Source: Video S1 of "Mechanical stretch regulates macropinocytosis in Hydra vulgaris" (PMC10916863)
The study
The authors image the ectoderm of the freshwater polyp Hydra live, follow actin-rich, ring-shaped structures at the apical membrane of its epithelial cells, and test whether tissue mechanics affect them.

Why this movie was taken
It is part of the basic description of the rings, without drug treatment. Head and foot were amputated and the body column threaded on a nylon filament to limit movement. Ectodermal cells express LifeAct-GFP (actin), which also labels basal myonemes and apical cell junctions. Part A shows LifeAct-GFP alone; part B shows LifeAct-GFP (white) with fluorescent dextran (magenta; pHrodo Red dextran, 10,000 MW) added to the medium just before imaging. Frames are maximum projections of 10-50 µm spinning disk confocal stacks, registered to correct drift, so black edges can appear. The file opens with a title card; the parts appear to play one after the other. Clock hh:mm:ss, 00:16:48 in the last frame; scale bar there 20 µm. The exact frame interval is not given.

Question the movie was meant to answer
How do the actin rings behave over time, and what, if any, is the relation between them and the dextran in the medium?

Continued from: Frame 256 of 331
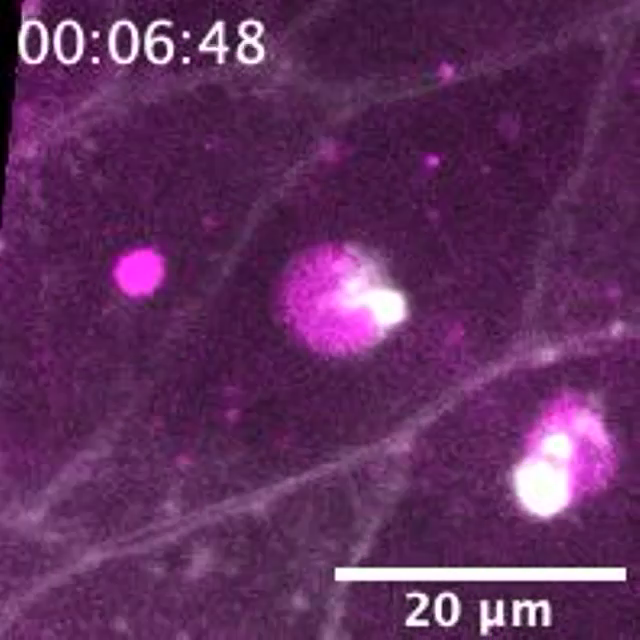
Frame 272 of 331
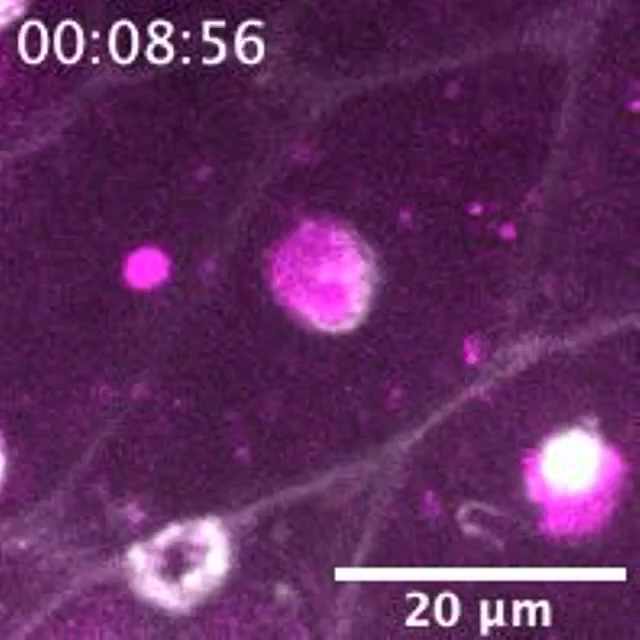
The central cell dismantles its actin plug and keeps the dextran, so its cup has very probably become a true macropinosome. The plug shrinks from about 4 to 2 µm by 7:52 and flattens into a thin edge coat by 8:32, yet the pouch stays 7-8 µm across. If lip actin alone had been holding the mouth shut, the fluid should have escaped; membrane fission is the simplest explanation. The pouch now resembles a larger version of the uncoated sphere.

The neighbouring vesicle, from the former dense shell, does the opposite although it closed earlier: its total LifeAct-GFP doubles between about 7:12 and 8:32 as actin spreads from the plug over the pouch, then falls back to a plug by 8:56. Tilt alone should move actin rather than double it, so this is probably a burst of assembly, and actin shedding does not follow a fixed timer.

Beside a cell border, a new ring appears faintly by 7:12 and brightens strongly by 7:52. It stays about 7 µm wide while its rim thickens inward, narrowing the hole from about 4 to 3 µm, without concentrating dextran: cups apparently vary in size, and this one may be starting to close.

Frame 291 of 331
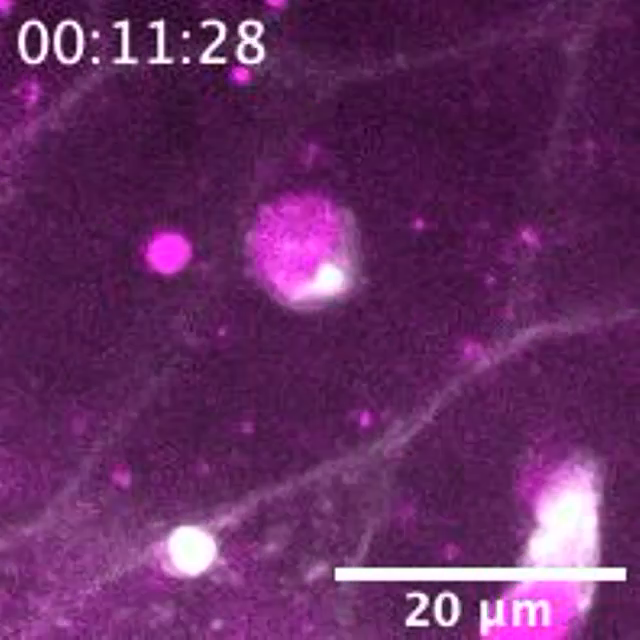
The neighbouring vesicle is recoated and squeezed by actin, while the small cup beside the cell border runs through closure. The neighbour first sheds much of its plug, reaching a minimum near 9:44, and its dextran pouch is bright. From about 10:24 actin spreads from the plug around the pouch, and total LifeAct-GFP rises about threefold by 11:12. As the coat thickens, the vesicle elongates and its dextran is pushed out of the coated part to the far side; by 11:28 the actin is already falling. A contracting coat probably deforms the vesicle, though tilt may add to the elongation.

In the small cup, dextran enters one side of the hole by 9:12 and fills it by about 9:36 as the LifeAct-GFP ring tightens. The outline shrinks from 7 to about 3.5 µm, and the hole becomes a pinpoint by 10:40 and unresolved by 11:04. Enclosure of medium during constriction thus repeats at a smaller scale, although the dense plug hides how much fluid it keeps.

Actin also returns to the central vesicle: a focal patch appears on the edge coat from 10:00-10:08 and brightens, while the dextran compartment stays 7-8 µm wide. It and the uncoated sphere approach each other, from about 12 to 9 µm, perhaps through shear between depths.

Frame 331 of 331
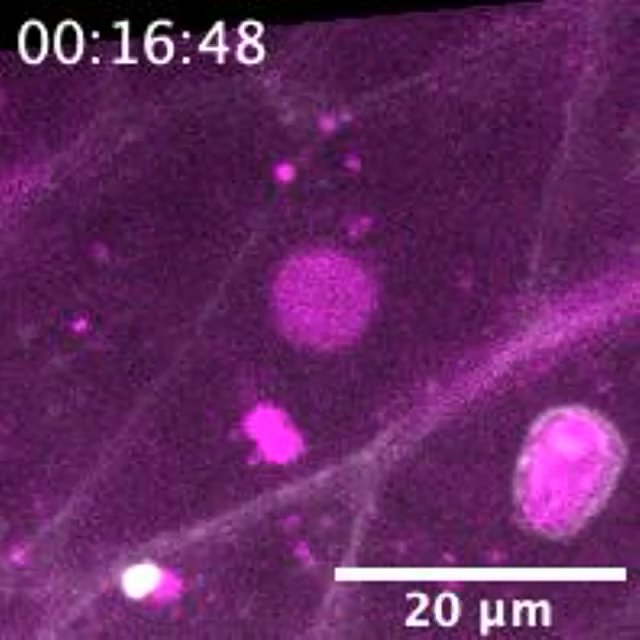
The central macropinosome goes through a second actin cycle, so the earlier patch was the start of a recoating. LifeAct-GFP spreads over the pouch from about 12:00 and by 13:28 forms a ring around a small dextran-filled gap, while the pouch becomes angular and flattened. At 14:56 the coat lies to one side as a dextran sphere emerges beside it, and by 15:12 the actin is gone. The sphere then widens from about 6 to 7 µm and dims by about a quarter, roughly what dilution by swelling would give.

The neighbour completes the same sequence earlier: almost all its actin is lost by 11:52, its two-lobed dextran body re-rounds by 13:28, and actin regrows from about 16:00. Repetition makes a new cup overlying the central vesicle less likely. In RPE1 cells, macropinosomes are squeezed out through gaps in their actin coat [PMC8590015], and in macrophages actin repeatedly cages phagosomes [PMC2920849]; something similar probably happens here.

The small cup's plug reveals a 2 µm dextran pouch, so it too kept fluid. Another ring appears at the field edge from about 13:28 and tightens around dextran. The bright body now below the central vesicle is probably the uncoated sphere, displaced by about 12 µm and smeared by another sheet movement.

Overall, rings enclose medium and leave dextran vesicles that outlast their actin: strong evidence for macropinocytosis, although membrane fission was never seen directly.

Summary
Hydra ectodermal cells build transient actin cups on their apical membrane, close them over medium and keep some of it in vesicles. In part A, a 3 µm LifeAct-GFP ring widened to 12-13 µm by 2:40 while its rim thickened, shrank from about 3:20, collapsed off-centre by 5:36 and had lost almost all its actin by 7:36.

In part B, the central cup reached 14-15 µm, filled with dextran around 1:36, and then narrowed its lip to an actin plug with no visible hole by 4:56. A dextran pouch about 8 µm wide stayed beneath it, survived sheet contraction and relaxation at 5:52-6:24, and outlasted the plug, which was largely lost by 8:32. Actin returned from about 10:00, covered and deformed the compartment from about 12:00, and was gone by 15:12. The neighbouring vesicle was likewise recoated, squeezed and stripped, with actin peaks at about 8:32 and 11:12. Smaller and newer cups closed on their own schedules. Probably branched actin builds the rims and lip assembly or myosin closes them, but neither was tested here.

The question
The rings form, widen, constrict and lose their actin within about eight minutes in part A (frames 83-144). In part B they enclose dextran-containing medium: it fills the central cup (frames 214-217), is retained as the mouth narrows (224-242), moves with the tissue (249-256) and remains after the plug is lost (272). Two other cups also keep dextran (331). The movie answers the first part clearly and gives strong support for macropinocytic uptake. The answer is partial on sealing: actin hides the mouth, projections lose depth, and fission is never seen. Dextran in grooves also shows that signal alone is not uptake, and part A cannot test it.

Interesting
1. Actin returns to dextran vesicles after being shed, deforms them and leaves abruptly. The neighbour's LifeAct-GFP rises about threefold to 11:12 and is nearly gone by 11:52; the central vesicle repeats this later, with its coat sliding to one side at 14:56. In RPE1 cells, macropinosomes are squeezed out through gaps in their actin coat [PMC8590015], so this could push vesicles inward. I am fairly sure of the recoating because it occurs twice, but not of its function or of membrane continuity. Fast volumetric imaging with a membrane marker would help.

2. Vesicle brightness changes in different directions. The neighbour's dextran roughly doubles between 5:12 and 10:00, as slow acidification of pHrodo would predict, whereas the central vesicle dims by about a quarter as it swells after 15:12. I have low confidence: actin overlap, tilt, depth and display saturation could contribute, although opposite changes at the same time argue against bleaching alone. Pulse-chase with pH-sensitive and pH-insensitive dextrans, with and without a V-ATPase inhibitor, would test it.

3. Cups close off-centre, gathering lip actin into a plug beside the pouch. One-sided lip growth or anchoring near a junction could cause this. In Dictyostelium, lips close by inward actin polymerization without detectable myosin II [PMC7614961]. I am fairly sure of the asymmetry, though tilt exaggerates it, but unsure of the cause. Myosin and Arp2/3 reporters, with local laser cuts of the lip, would help.

